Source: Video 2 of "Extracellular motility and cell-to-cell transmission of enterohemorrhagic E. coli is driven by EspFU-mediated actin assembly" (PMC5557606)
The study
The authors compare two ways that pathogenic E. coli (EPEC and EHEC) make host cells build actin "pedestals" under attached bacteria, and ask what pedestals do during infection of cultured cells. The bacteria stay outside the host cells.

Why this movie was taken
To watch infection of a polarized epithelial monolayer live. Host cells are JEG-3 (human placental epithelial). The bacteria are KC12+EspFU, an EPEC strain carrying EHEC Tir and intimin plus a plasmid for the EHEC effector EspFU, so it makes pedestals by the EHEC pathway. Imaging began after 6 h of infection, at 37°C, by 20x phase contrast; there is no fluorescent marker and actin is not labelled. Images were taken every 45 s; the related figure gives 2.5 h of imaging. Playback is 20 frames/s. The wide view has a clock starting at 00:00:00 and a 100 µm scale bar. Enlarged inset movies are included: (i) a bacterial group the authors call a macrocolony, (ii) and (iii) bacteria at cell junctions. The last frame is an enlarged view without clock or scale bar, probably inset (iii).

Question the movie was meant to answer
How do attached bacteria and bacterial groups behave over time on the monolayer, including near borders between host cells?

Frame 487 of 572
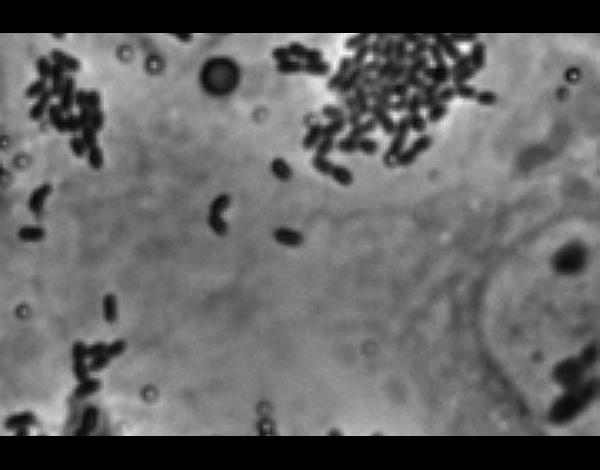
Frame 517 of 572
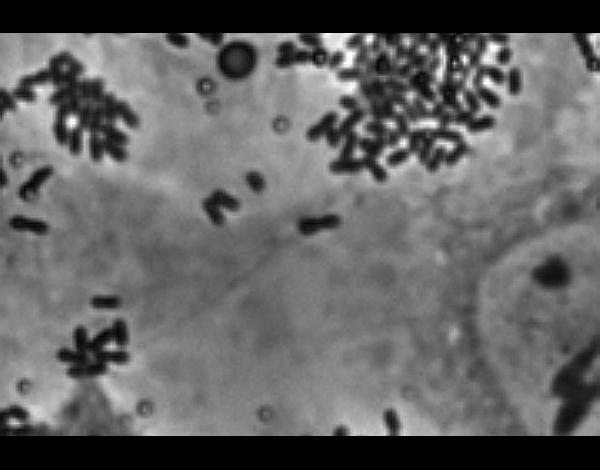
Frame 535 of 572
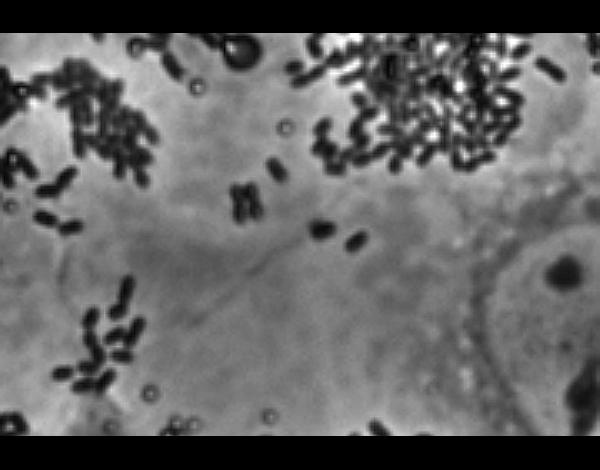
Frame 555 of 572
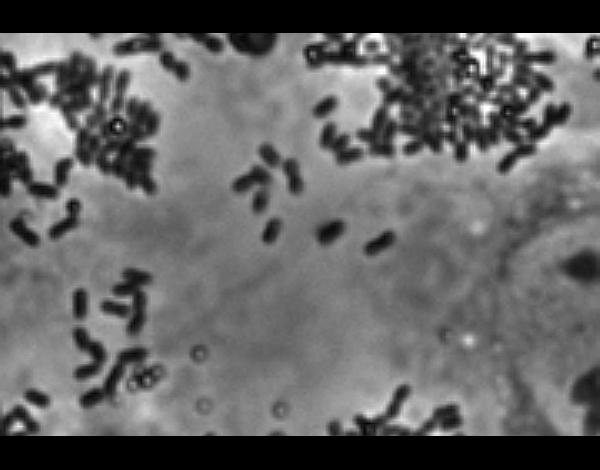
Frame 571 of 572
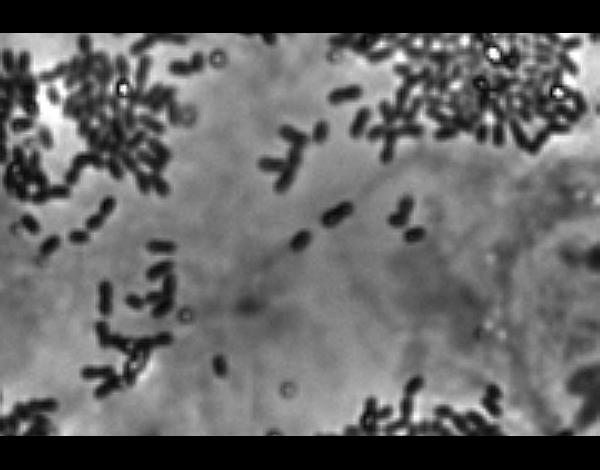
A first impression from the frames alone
Division on a host border may place sister bacteria on two different host cells. Seen: a two-lobed rod on the border line divides. One daughter stays on the line while the other moves to the side of the large-nucleus cell, and it is still there when the border reappears. Inference: the division axis lying across a junction could carry a daughter over, so spread need not require crawling over an intact border. The border was faint at the key moment, and a passing rod blurs the last minute.

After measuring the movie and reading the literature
Division on a host border infects next cell
In one of the two border divisions I followed, one sister bacterium stayed on the line between two host cells and the other moved to the neighbouring cell's side, an event the paper itself shows in Figure 7B and names as its route of spread.

Three things cannot be tested here: which host each sister is bound to, whether the mother was bound to both, and whether EspFU matters. The movie has no junction or actin label, and no usable control. What can be tested is the event itself, and it is real in one of the two border divisions I followed.

In inset iii, a daughter of a division on the upper cell (about frame 461) drifts to the place where host borders meet. It grows from 3.7 to 5.1 um, lies obliquely across the border, and splits at 526-530, at about 73.5 min, or 7.2 h of infection. The left sister stays within 1 um of the fitted border through frame 568. The right sister reaches 6.0 um on the large-nucleus side, with some return on the way, and divides again at the end. The border is more than a chance streak in all ten windows, narrowly so at frame 511. Tissue drift of 0.7-1.4 um cannot account for it.

Several measurements narrow the claim. The border arm nearest the right sister cannot be measured at division, and is visible only before and well after it. The distance between sisters is ordinary: a pair born on the upper cell parted to 6.7 um within 15 min. So the evidence for crossing is the side of the border, not the separation. In inset ii, a rod dividing on a border at about frame 308 left descendants in a file along the line; one sister strayed 2.0 um and came back. Its axis was as oblique to the border as in inset iii, so the division axis alone does not explain the crossing.

The first reader set division against crawling. The pixels show both: movement to the border, division there, and movement away.

The source paper reports this very event. Fig 7B follows the same bacterium, draws the border and marks one daughter as adhered to the adjacent cell. The abstract states that bacteria at junctions form a second pedestal on a neighbouring cell and divide, so that one daughter infects it. Fig 7C, with one labelled host cell, and Fig 8, with fixed cells, supply the mechanism that this movie cannot. The nearest independent paper I opened, PMC5479554, has EPEC attaching at contacts and growing at a tricellular junction, without a sister split in the passages read.

Nothing substantive is left as new. The observation is correct for one event, and it is already published in its source.

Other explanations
1. The mother was already wholly on the large-nucleus cell, and A merely lies near the border: about 10%. For: its centroid is -0.9 to +0.4 um from the line before division (frames 505-526), too close to decide. Against: A stays on the line and later aligns with it.
2. The border moved under still bacteria: about 4%. Against: A keeps its place on the line while B leaves; tissue drift is 0.7-1.4 um.
3. Overlapping cell edges, so both sisters stay on the upper cell: about 4%. Cannot be excluded without a membrane label (inference).
4. A passing rod mistaken for a sister: about 2%. For: loose rods pass (frames 525, 528, 556-572). Against: growth, neck and split in consecutive frames.

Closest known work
PMC5557606 (source; opened): same bacterium, same event, same reading, plus labelled evidence for a second pedestal. Nothing substantive is left as new.
PMC5479554 (opened): EPEC on MDCK attach at cell-cell contacts in 76 of 102 events, and one moves to a tricellular junction where a colony forms. Same: arrival and growth at junctions. Differs: passages read do not follow sisters onto different hosts.
PMC7157822 (abstract only): EspFU enhances EPEC adherence; no junction division in the part shown.

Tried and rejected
Cuts, drift, a moving border, a passing rod and a chance dark line were tested; none explains the split. My earlier idea that inset ii differed because its rods lay along the border is withdrawn: its mother lay obliquely, like that of iii. In ii one sister stood 2.0 um off the line at frame 320 and was back within 0.6 um by 343; descendants then stayed in file (the fit at 330 failed, contrast 0.81, and those at 296 and 435 were weak). Failed fits at 571, and the single-step nucleus registration at 572, were dropped. S1 and S3 could not test it.

